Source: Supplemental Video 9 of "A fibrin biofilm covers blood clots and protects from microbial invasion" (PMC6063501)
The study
The authors examine how fibrin is arranged where clotting blood, plasma or purified fibrinogen meets air, using electron and confocal microscopy, surface-pressure measurements and mouse skin wounds.

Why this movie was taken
It belongs to a set comparing fibrinogen, fibrin monomers and polymerizing fibrin. Here human plasma, diluted by half and spiked with Alexa Fluor 488-fibrinogen (green: labelled fibrinogen/fibrin), was preincubated with the peptide GPRP (5 mM) to prevent polymerization; thrombin (0.5 U/ml) was then added, giving fibrin monomers. A drop in an open well was imaged at once by confocal microscopy at its air-liquid interface (40x oil objective; stacks of 29 slices, 0.7 µm apart, every 60 s) and shown as one 3D rendering. Axes: X and Y 0-210 µm, Z 0-20 µm. The printed clock runs from 1 to 3,600 s. The paper does not identify the individual bright green spots.

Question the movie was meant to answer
When polymerization is blocked in plasma, does green signal at the air-liquid interface change over an hour, and if so where and how fast?

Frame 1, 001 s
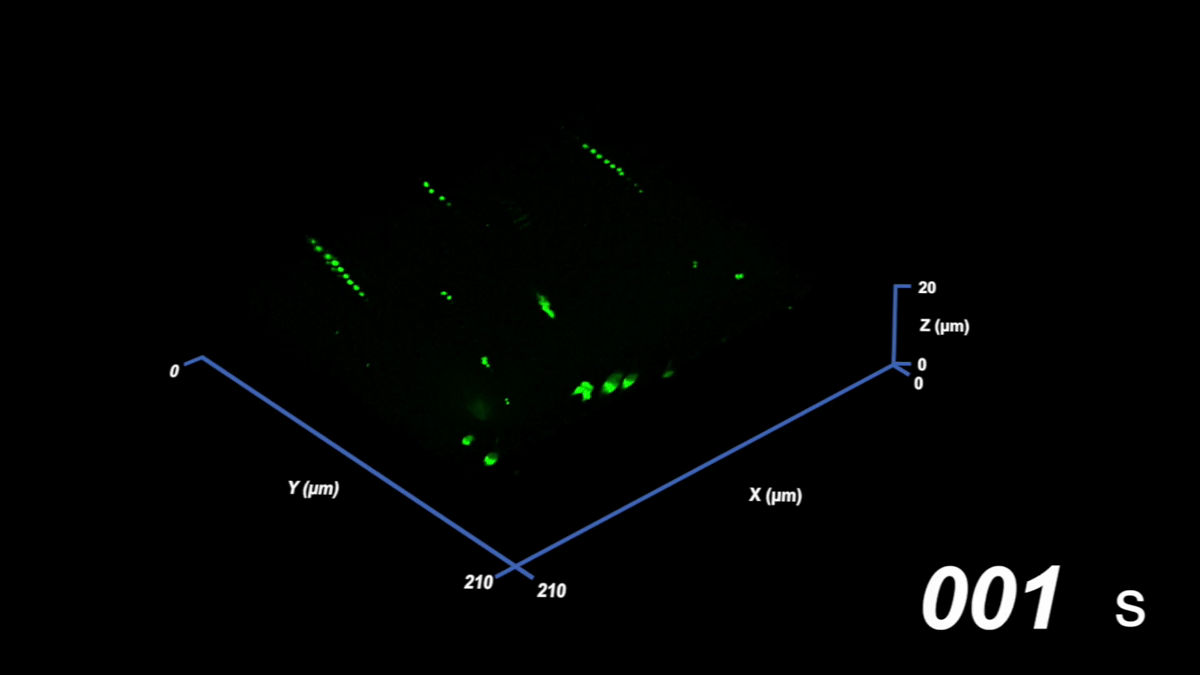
Fibrinogen is a soluble plasma protein with a central E region flanked by two D regions. Thrombin clips fibrinopeptides from the centre, exposing "knobs" that normally dock into "holes" in the D regions of neighbouring molecules, so that monomers assemble into protofibrils and then fibres. GPRP mimics knob A and fills its holes, so thrombin should still make monomers that stay largely unable to polymerize. Fibrinogen and its derivatives are also surface-active, as are albumin and other plasma proteins that could compete for the air-liquid interface. The experiment therefore asks whether monomers gather at that interface without the knob-hole bonds that build a clot.

At 1 s the drop contains no visible fibre network, and no continuous labelled layer marks its surface. The background is almost dark, so labelled protein that is presumably dissolved throughout the plasma is too dilute to show at this display setting. Only scattered bright bodies stand out, perhaps small fibrinogen aggregates, though their identity is unknown. The evenly spaced rows of dots are probably single particles drifting while successive slices were taken, rather than beaded fibres; if so, the liquid is still mobile. This frame is the baseline, and it cannot itself show that thrombin has acted.

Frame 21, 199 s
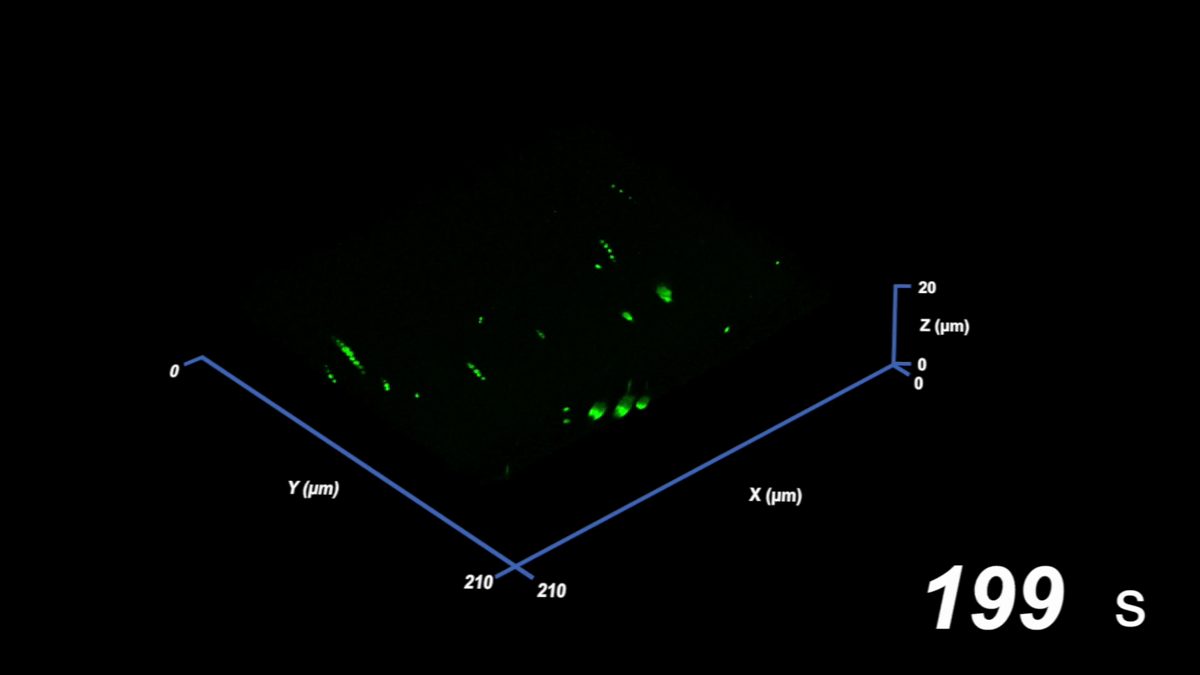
The plasma is still liquid a little over three minutes in, with no sign of gelation. The small bodies occupy quite different positions in each new stack, and some still smear into rows of dots, which strengthens the drift reading; a fibre network would trap them. That fits GPRP occupying the D-region holes, so any monomers thrombin has made cannot join into fibres. It is a weak test so early, though: in the companion movie of plasma with thrombin, whose dose may differ, fibres appear only after more than 20 minutes. The frames do not show the cleavage itself.

Three larger bodies behave differently: they keep their spacing and stay compact while moving together by about 8 µm toward high Y, with some shift in depth. The drop's margin, where dissolved label gives way to darkness, advances the same way. The bodies probably ride on or just inside that margin as the drop settles or spreads, although sample or focus drift could move both.

No continuous fibrinogen layer has become visible at the air-liquid interface. Adsorption may be too sparse to detect, or other plasma proteins may hold the surface.

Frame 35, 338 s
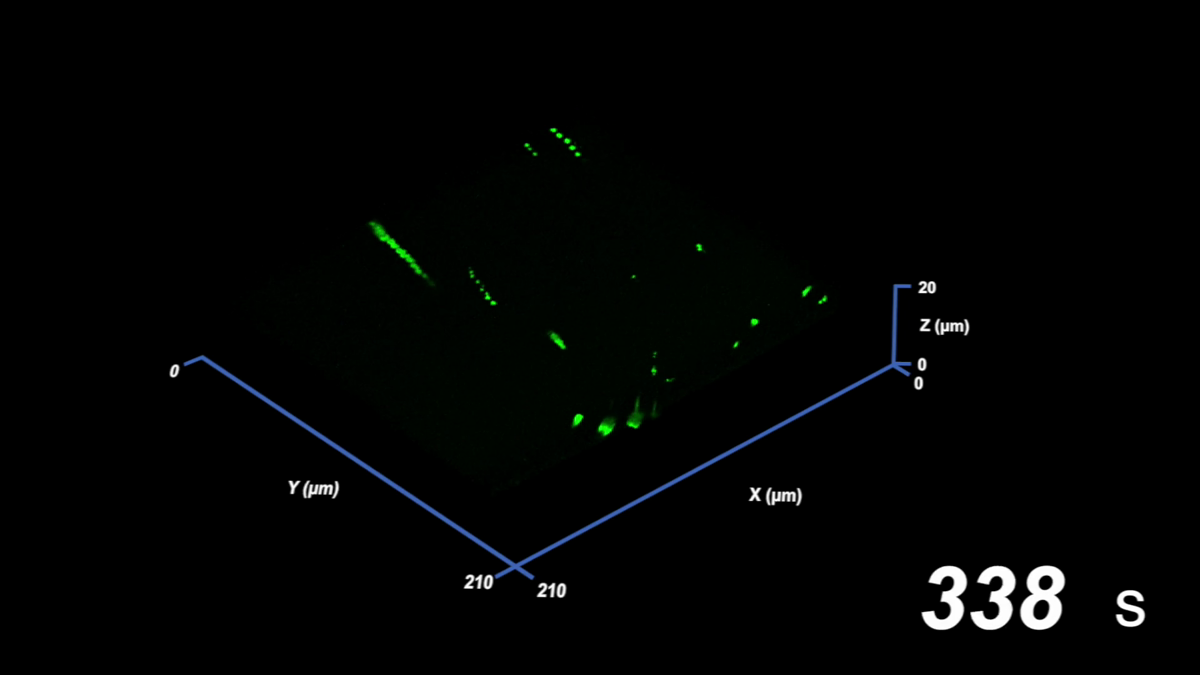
Five and a half minutes in, the plasma still behaves as a flowing liquid, and no fibrinogen film or fibre network has formed. In both stacks taken during this interval, the small bodies occupy new positions. The longest dotted trails all lean the same way and span tens of micrometres, each apparently laid down within a single stack. Independent Brownian motion would not align them, so a shared current, perhaps driven by evaporation or surface-tension gradients, is probably carrying the particles. Monomers linked into a gel would have stopped this movement, which is consistent with GPRP's block, though it is still early to test it.

The clustered larger bodies move another 7 µm or so toward high Y, roughly keeping their spacing, and smear mainly along depth, as near-stationary objects would. The drop's dim margin advances with them, so they probably sit at or near the drop's boundary. A fourth compact body now lies beside them while the farthest fades, perhaps sinking or drifting out of focus. Because their neighbours sweep past, focus or stage drift alone cannot explain the difference; local anchoring or slower flow remains possible.

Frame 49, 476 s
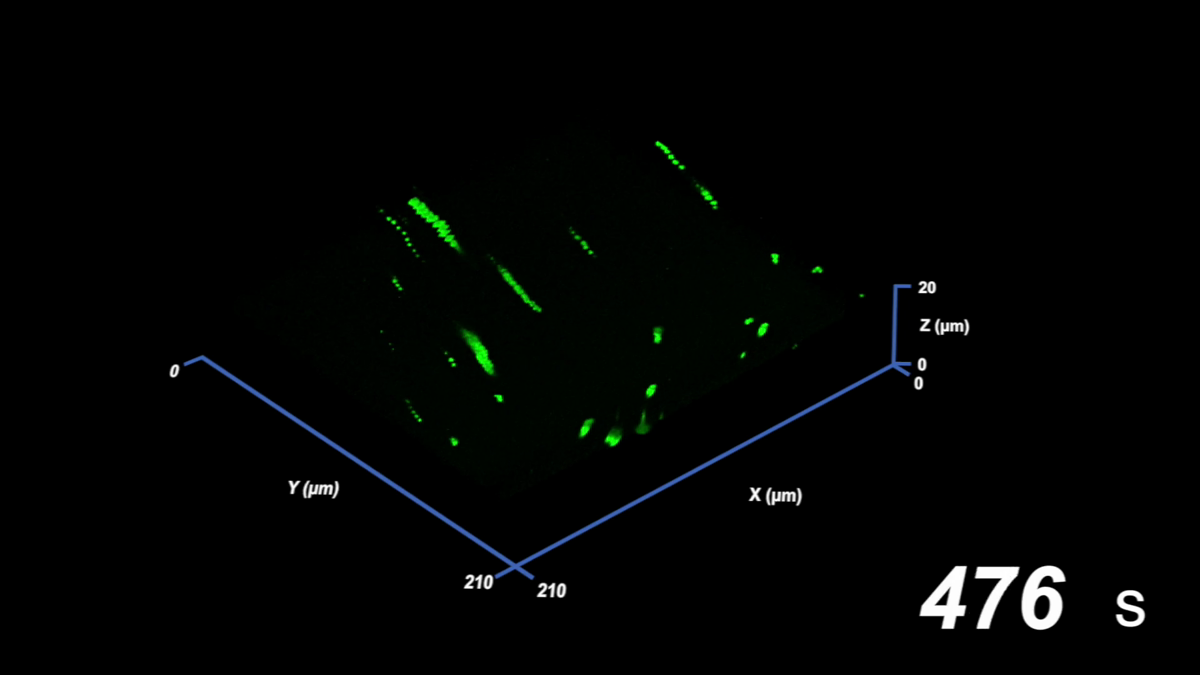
The thrombin-treated plasma is still a moving liquid at nearly eight minutes, with no fibres and no continuous fibrinogen layer at its air-facing surface. Particles take up different positions in both new stacks, and their dotted trails remain nearly parallel, so a shared current persists. Some paired rows keep a constant separation, as expected if neighbouring particles or parts of one aggregate ride together.

Trail length now reveals a flow gradient: particles sweep furthest on the low-Y side, while those near the high-Y edge stay compact. The clustered bodies lie in that slow region and creep together by a few micrometres, alongside another compact body that stays close in both stacks. Slower local flow therefore looks likelier than the anchoring I suggested earlier, though depth differences could contribute.

Roughly twice as many bright bodies are visible as at 338 s. The current has probably carried them in or gathered them near the surface; new aggregation is possible, but discrete bodies are not evidence of a monomer film.

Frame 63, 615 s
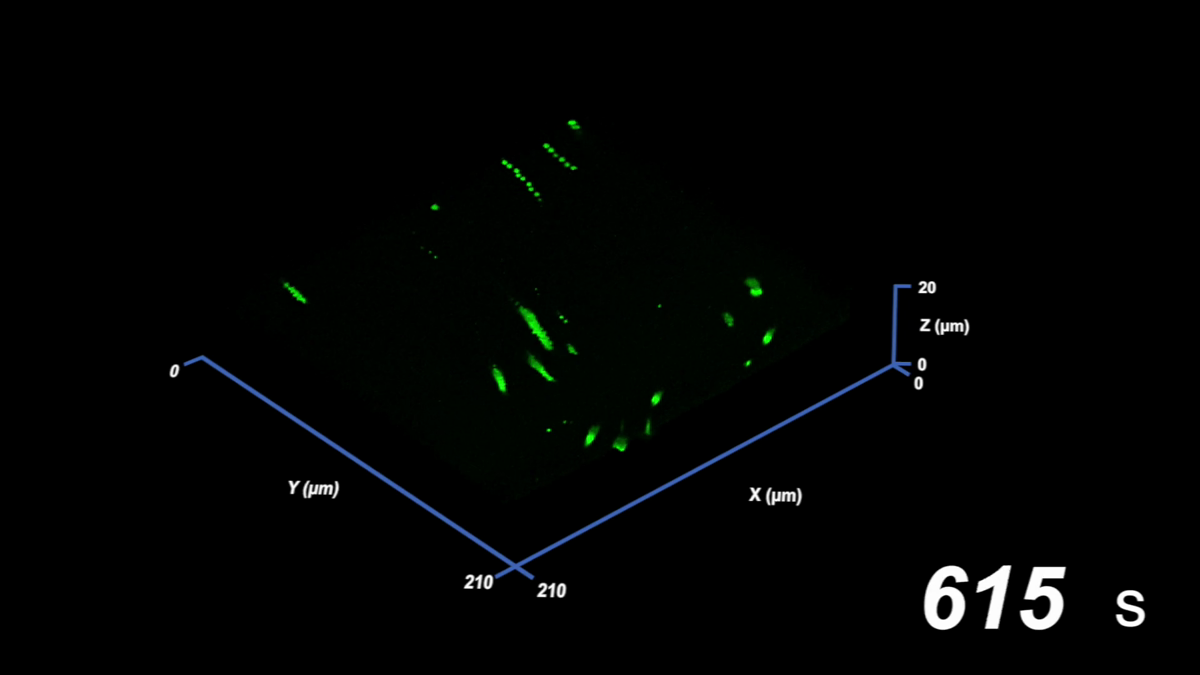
The thrombin-treated plasma remains liquid past ten minutes, still without fibres or a continuous fibrinogen layer at its air-facing surface. Fast-drifting particles are replaced between the two new stacks, and their trails remain roughly parallel, so the shared current continues. The number of bodies drops in the first stack and partly recovers in the second. The rise I noted at 476 s was therefore passing traffic rather than sustained gathering or aggregation.

Near the high-Y edge, the clustered bodies creep together by only about 5 µm, and two others roughly 80 µm away along X shift by nearly the same amount in the same direction. A broad slow strip of liquid could do this, but such uniform movement also fits bodies held by a common support, with slight sample or focus drift, so anchoring deserves to stay open. A weak protein skin is one possible support, but no labelled film shows it.

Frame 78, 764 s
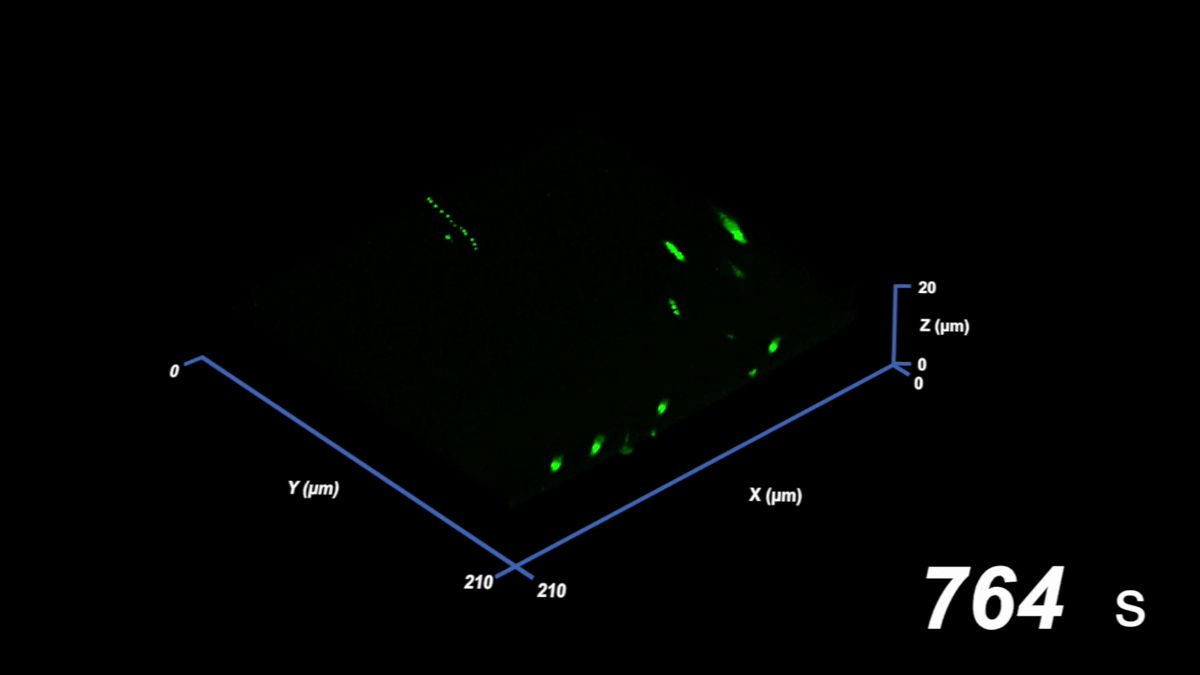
The thrombin-treated plasma stays liquid to nearly 13 minutes, with no fibres and no continuous fibrinogen layer at the air-facing surface, so GPRP's block still appears to be holding. Particles across most of the field are replaced in each of the three new stacks, and their trails still run roughly parallel along Y, one broad trail reaching about 40 µm. Few particles remain by 764 s, but numbers have fluctuated before, so this does not show clearing or dissolution.

Near the high-Y edge, a compact body joins the line of slow ones and stays through all three stacks. The whole group, including the pair farther along X, shifts by about 5 µm with little change in spacing. Such uniform movement over roughly 100 µm strengthens the case for a shared support plus slight sample or focus drift. The support could be a weak unlabelled protein film or a well surface; an evenly slow strip of liquid is still possible.

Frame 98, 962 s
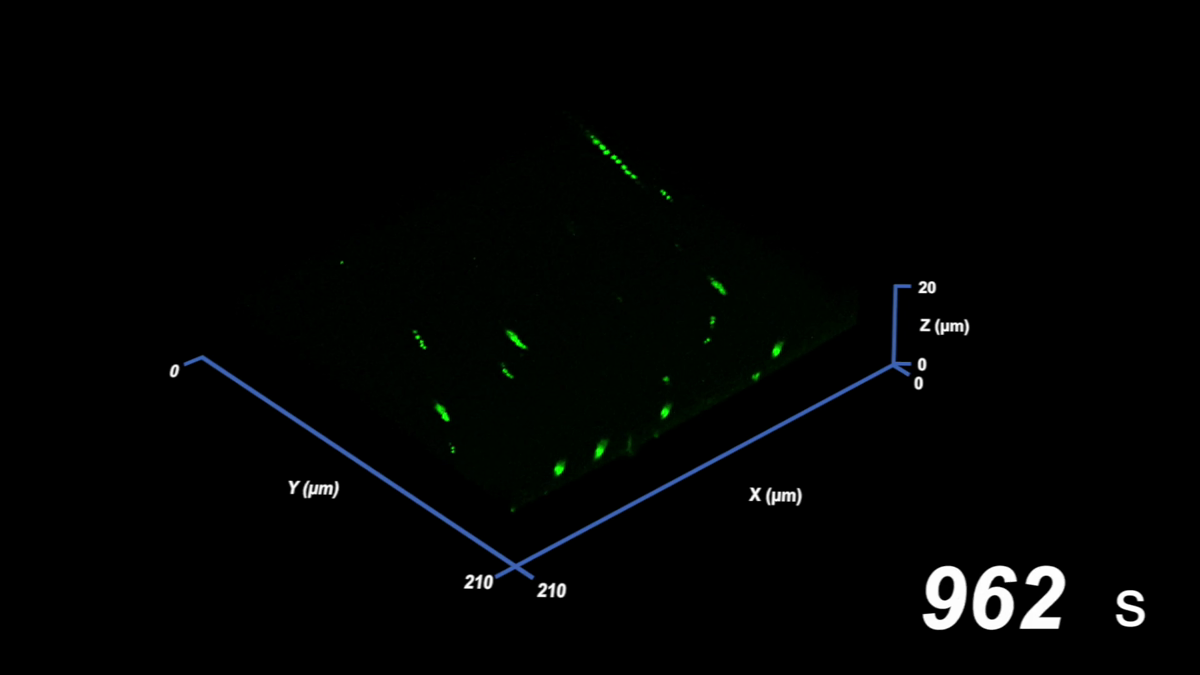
The thrombin-treated plasma is still a moving liquid at 16 minutes, with no fibres. Particles are replaced in both new stacks and become more numerous than at 764 s, confirming that the earlier scarcity was not clearing.

A first trace of labelled protein may now be gathering at the drop's high-Y margin. A faint diffuse strip runs along the lowest slices there, about one and a half times as bright as the interior, while the interior itself has not changed. It is thin and weak, so it could still come from a small shift of the margin.

The shared current persists, and its gradient is clear again. Trails reach several tens of micrometres toward low Y, shorten across the middle, and give way near the high-Y edge to compact bodies. Those bodies keep their spacing over roughly 120 µm and shift together by only about 3 µm in more than three minutes. Liquid slowing gradually toward them suggests drag from a nearly immobile boundary, either a well surface or a drop surface stiffened by adsorbed protein, as surfactants do at other air-water interfaces (PMC9934013).

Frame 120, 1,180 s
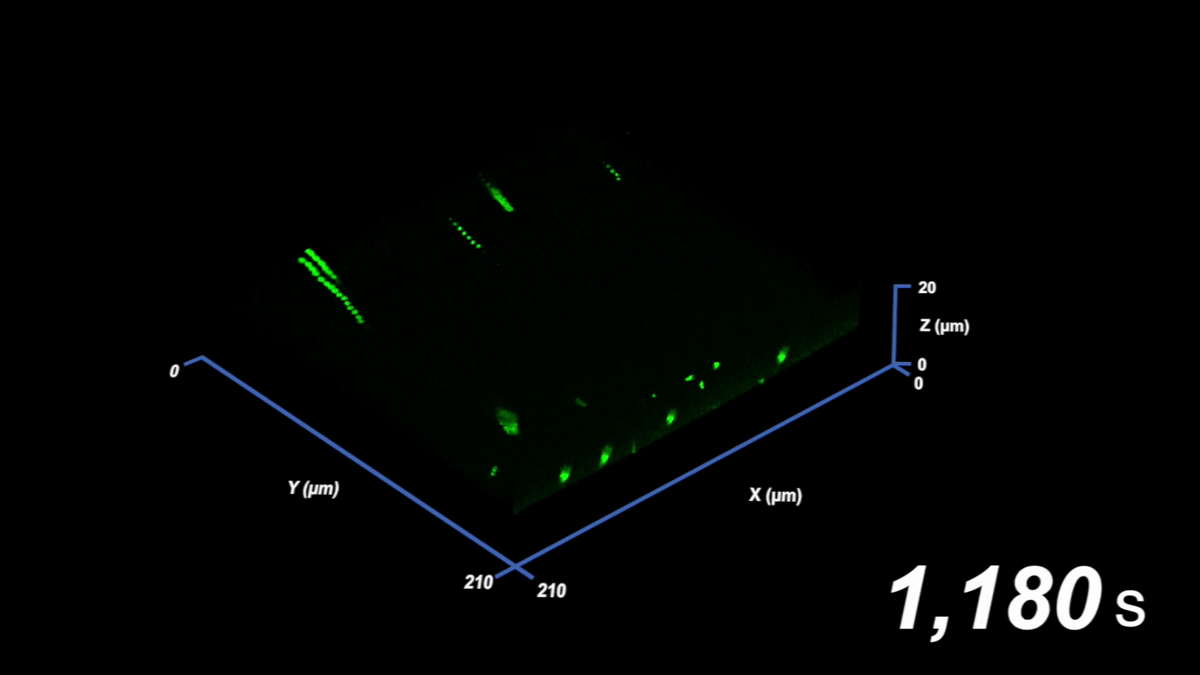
Labelled protein is now visibly gathering along the drop's high-Y margin, nearly 20 minutes in. A faint, fairly continuous strip lines the whole edge, about twice as bright as the interior in the lowest slices and fading upward. Dissolved label newly entering the stack should have brightened the interior too, and it has not. Weak accumulation at the boundary is therefore likelier, though the margin is still advancing slightly and could contribute.

The thrombin-treated plasma beside it flows freely, without fibres, as expected if GPRP's block holds. The mobile particles are replaced in each of the four new stacks. They thin out by 1,071 s, rebound by 1,111 s and thin again by 1,180 s, as passing traffic would. The flow gradient persists, with a double trail of roughly 40 µm at low Y and compact bodies near the high-Y edge.

The long-lived bodies there creep another 3 µm or so toward that edge, still keeping their spacing. New small bodies lie beside them at 1,180 s, but whether the slow zone retains them is not yet clear.

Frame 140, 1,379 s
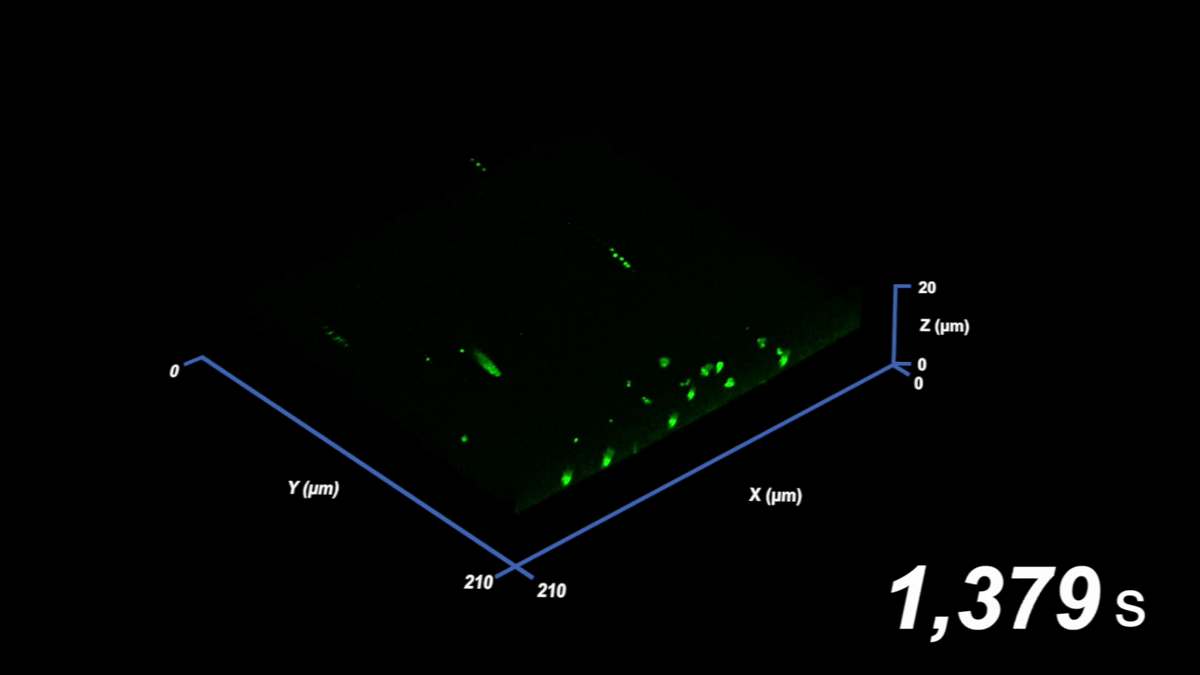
The slow zone near the high-Y edge now appears to hold on to some particles, the point left open at 1,180 s. One compact body stays close to its 1,180 s position through both new stacks, and another appears in the first and stays through the second. The longer-lived bodies shift by only about 2 µm. In the second stack, roughly ten more compact bodies appear within a few tens of micrometres of that edge. Their abrupt arrival suggests delivery by the current rather than gradual aggregation of monomers, but it is too early to say they will stay.

Elsewhere particles are still replaced, so the plasma remains liquid at 23 minutes, as expected if GPRP still blocks knob-hole bonding. Trails in both stacks reach only about 10-20 µm, even toward low Y. The current may be weakening, or these few particles may travel in slower liquid.

No fibres have formed. The diffuse strip at the high-Y margin brightens a little more and reaches higher up the face, while the interior stays as dim as before, which supports slow accumulation of labelled fibrinogen or monomers there.

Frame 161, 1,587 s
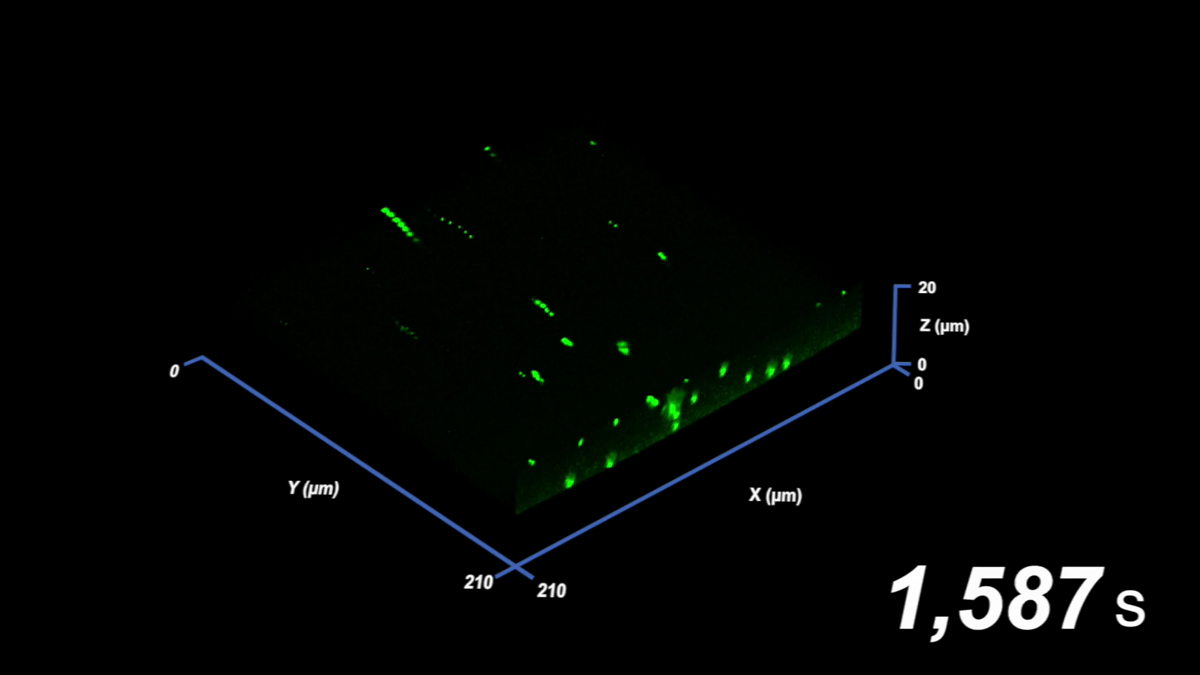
GPRP-blocked plasma is still flowing at 26 minutes, and my suggestion at 1,379 s that the current was weakening now looks wrong. Trails of roughly 25-35 µm return in the first of three new stacks, and similar ones appear in the last. The mobile particles thin out in between, again like passing traffic. No fibres have formed.

The slow zone near the high-Y edge does retain particles. Much of the batch delivered at 1,379 s survives the next stack, though it then rearranges, with some members lost. The resulting chain keeps nearly the same layout through the last two stacks. A larger, ragged body appears within it and persists, perhaps several trapped particles clumped together or a delivered aggregate. Its identity is unknown.

Diffuse label on the high-Y face keeps rising: the face is now about twice as bright as the interior overall and three times in the lowest slices, while the interior has barely changed. A boundary standing upright in the stack would show an adsorbed layer in just this way, spread through the depth, so slow gathering of fibrinogen or monomers is the better reading.

